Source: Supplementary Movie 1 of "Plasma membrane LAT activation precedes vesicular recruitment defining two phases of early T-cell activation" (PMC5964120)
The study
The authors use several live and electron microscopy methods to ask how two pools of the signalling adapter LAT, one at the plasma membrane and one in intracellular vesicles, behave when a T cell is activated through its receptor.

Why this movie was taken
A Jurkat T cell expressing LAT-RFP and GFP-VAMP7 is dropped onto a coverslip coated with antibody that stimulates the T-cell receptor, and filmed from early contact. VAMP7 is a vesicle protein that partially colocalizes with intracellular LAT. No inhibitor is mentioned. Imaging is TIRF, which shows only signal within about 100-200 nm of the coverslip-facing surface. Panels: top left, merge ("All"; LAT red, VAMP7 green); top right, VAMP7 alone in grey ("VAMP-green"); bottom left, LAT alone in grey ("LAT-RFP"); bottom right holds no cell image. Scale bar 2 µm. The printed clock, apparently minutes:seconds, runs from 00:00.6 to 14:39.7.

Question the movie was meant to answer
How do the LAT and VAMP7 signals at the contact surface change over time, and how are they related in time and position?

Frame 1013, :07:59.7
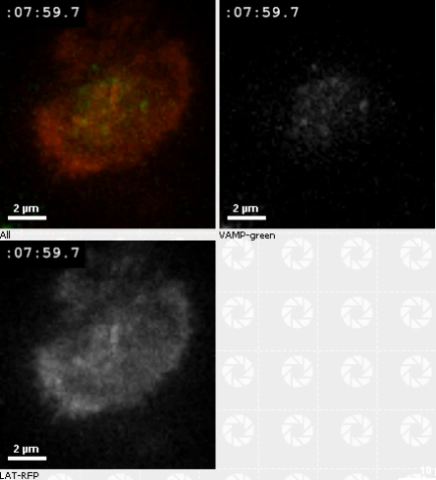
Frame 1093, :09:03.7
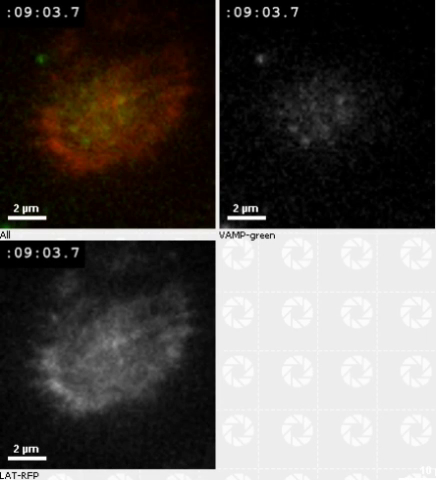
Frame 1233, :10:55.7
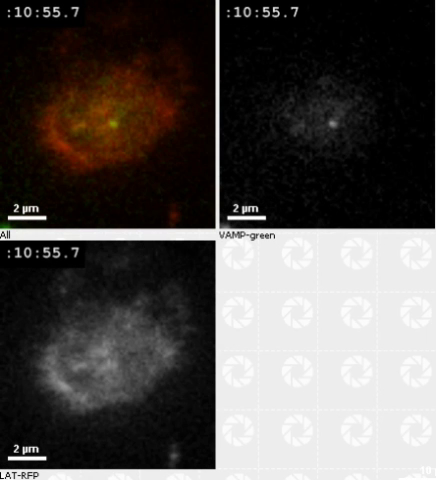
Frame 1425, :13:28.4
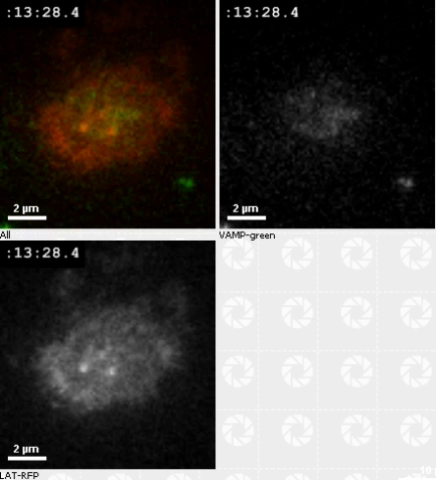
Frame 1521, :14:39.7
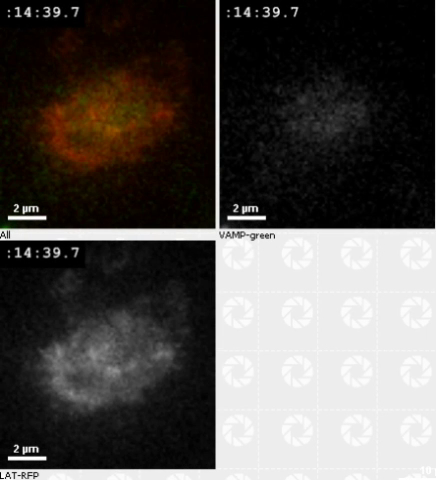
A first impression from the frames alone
VAMP7 keeps returning to one glass-fixed site while the surrounding contact contracts. Seen: a VAMP7 focus recurs within roughly 0.2-0.3 µm of one place at 8:23, 9:27, 10:07, 12:23 and 12:55, and the notes place VAMP7 there again at 14:15-14:31. Over part of this time the footprint shrinks from about 47 to 33 µm². Known: vesicles usually dock for seconds, and T-cell cortical actin flows inward. Inference: a site that ignores contraction may be a tethered endolysosomal structure held by an adhesion, an immobile receptor assembly or a captured microtubule end, rather than a series of random arrivals. The focus has gaps, so its identity through time is unproven.

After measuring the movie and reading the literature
A vesicle focus appears to park in place
In one activating T cell, a bright VAMP7 focus can be followed sliding about 1.4 µm across the contact surface to a spot where VAMP7 then remains, flickering, for about six minutes; what holds it there was not tested.

Two limits come first. This is one site in one cell, and nothing in the movie can show what holds the focus or whether it is one vesicle: there is no microtubule, adhesion or receptor marker, and images come only every 8 s.

Within those limits the first reader's sighting is real and was understated. From 8:23 to 14:39 a VAMP7 focus lies within 0.25 µm of one point at 36 of 48 time points. The next-best site reaches 19, and randomised foci reach at most 13-22 depending on the null. A fixed aperture is above matched controls at 44 of 48 time points, each gap being one sample. A stricter tracked position is off-site or missing at 13 of 48. 'Stays and flickers' describes this better than 'keeps returning'.

A focus can also be followed from about 6:08, sliding some 1.4 µm at about 0.8 µm/min before it stops near 8:00. Other foci are close at that moment, so its identity is inferred. The site was dark earlier, which excludes debris and camera defects.

The claim that the site ignores contraction is weak. My footprint mask shrinks from 42.7 to about 32.5 µm², but the rim along six measured rays retreats only 0.03-0.26 µm, and occupancy in cell coordinates is still 31 of 48.

The best reading is a long-lived VAMP7 compartment, or small cluster, that became docked or confined. Successive vesicles at one station remain a serious rival, since intensity decorrelates within about 16 s. LAT is raised at the site and LAT spots recur about 0.4 µm away, but their timing correlates poorly with VAMP7 (0.17), the LAT ratio at the tracked focus is only 1.06, and colour registration is unchecked.

Only Movie 2 is long enough to test repetition, and it agrees: a focus drifts about 2 µm, then parks for about 2.5 min while the footprint grows from 356 to 611 µm². It is saturated, and two other sites there persist nearly as well, so parking may be common rather than special.

Fig. 2a and 2d show such foci without comment. The paper reports dwell at microclusters and seconds-long trapping at LAT flares. The nearest other paper opened reports lytic granules resting almost immobile at T-cell contacts, with dwell times up to 239 s. What is left as new is the longer residence and the slide before it, in one cell: a new case of a known kind.

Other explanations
1) One delivery site visited by successive vesicles, about 30%. For: bright bursts, intensity decorrelating within about 16 s, foci approaching and separating at 9:35 and 12:47-12:55, 13 of 48 off-site samples. Against: only single-sample gaps in the fixed aperture and an incoming path. 8-s sampling cannot exclude it. 2) Random arrivals in a dense zone, under 2%. Against: 36 of 48 versus null maxima 13-22. 3) Debris or camera artefact, about 2%. Against: dark before arrival and a moving approach. 4) MTOC-associated pool at the surface, about 5%; against: it lies at the edge of the VAMP7 zone; untested, no microtubule marker. Separate modifier, compatible with any of these: the lobe itself is nearly static, so glass-fixed and cell-fixed are hardly separable. For: rim retreat 0.03-0.26 µm and 31 of 48 in cell coordinates. Against: other sites in the same zone reach only 19 of 48.

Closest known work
Nearest: PMC4546685 (opened, passages): lytic granules in TIRF at human CTL contacts dwell from under 1 s to 239 s (fusing granules, mean 28.5 s), at times almost as immobile as fixed beads and without needing to fuse. Same: long, nearly immobile residence at an activated T-cell surface. Left as new: VAMP7 in Jurkat, about 6 min at one site (if one compartment), with an incoming slide. PMC5964120 (source, read in part): same cell and marker, seconds-long trapping and microcluster dwell; does not describe this. PMC2943471 (opened, passages): 31% of NK lytic granules immobile, 15% after Rab27a knockdown; unstimulated cells. PMC9184626 (opened, passages): ligand-bound LFA-1 defines lytic secretion domains; a possible anchor, untested here. Abstracts only: PMC6605799, PMC10250740, PMC6692471.

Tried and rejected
Rejected: random arrivals; hot pixel or earlier debris. Not supported: clear separation of glass from cell coordinates (36 versus 31 of 48; y SD 0.149 versus 0.231 µm); tight VAMP7-LAT timing (0.17). Against continuous residence: 13 of 48 tracked points off-site or missing and rapid intensity decorrelation. LAT ratio at the tracked VAMP7 position was only about 1.06, much weaker than the fixed-aperture contrast in a check, probably because the LAT peak is offset. Against uniqueness: Movie 2 has other persistent sites at 140 and 133 of 217 frames. TIRF-SIM movies are too short.

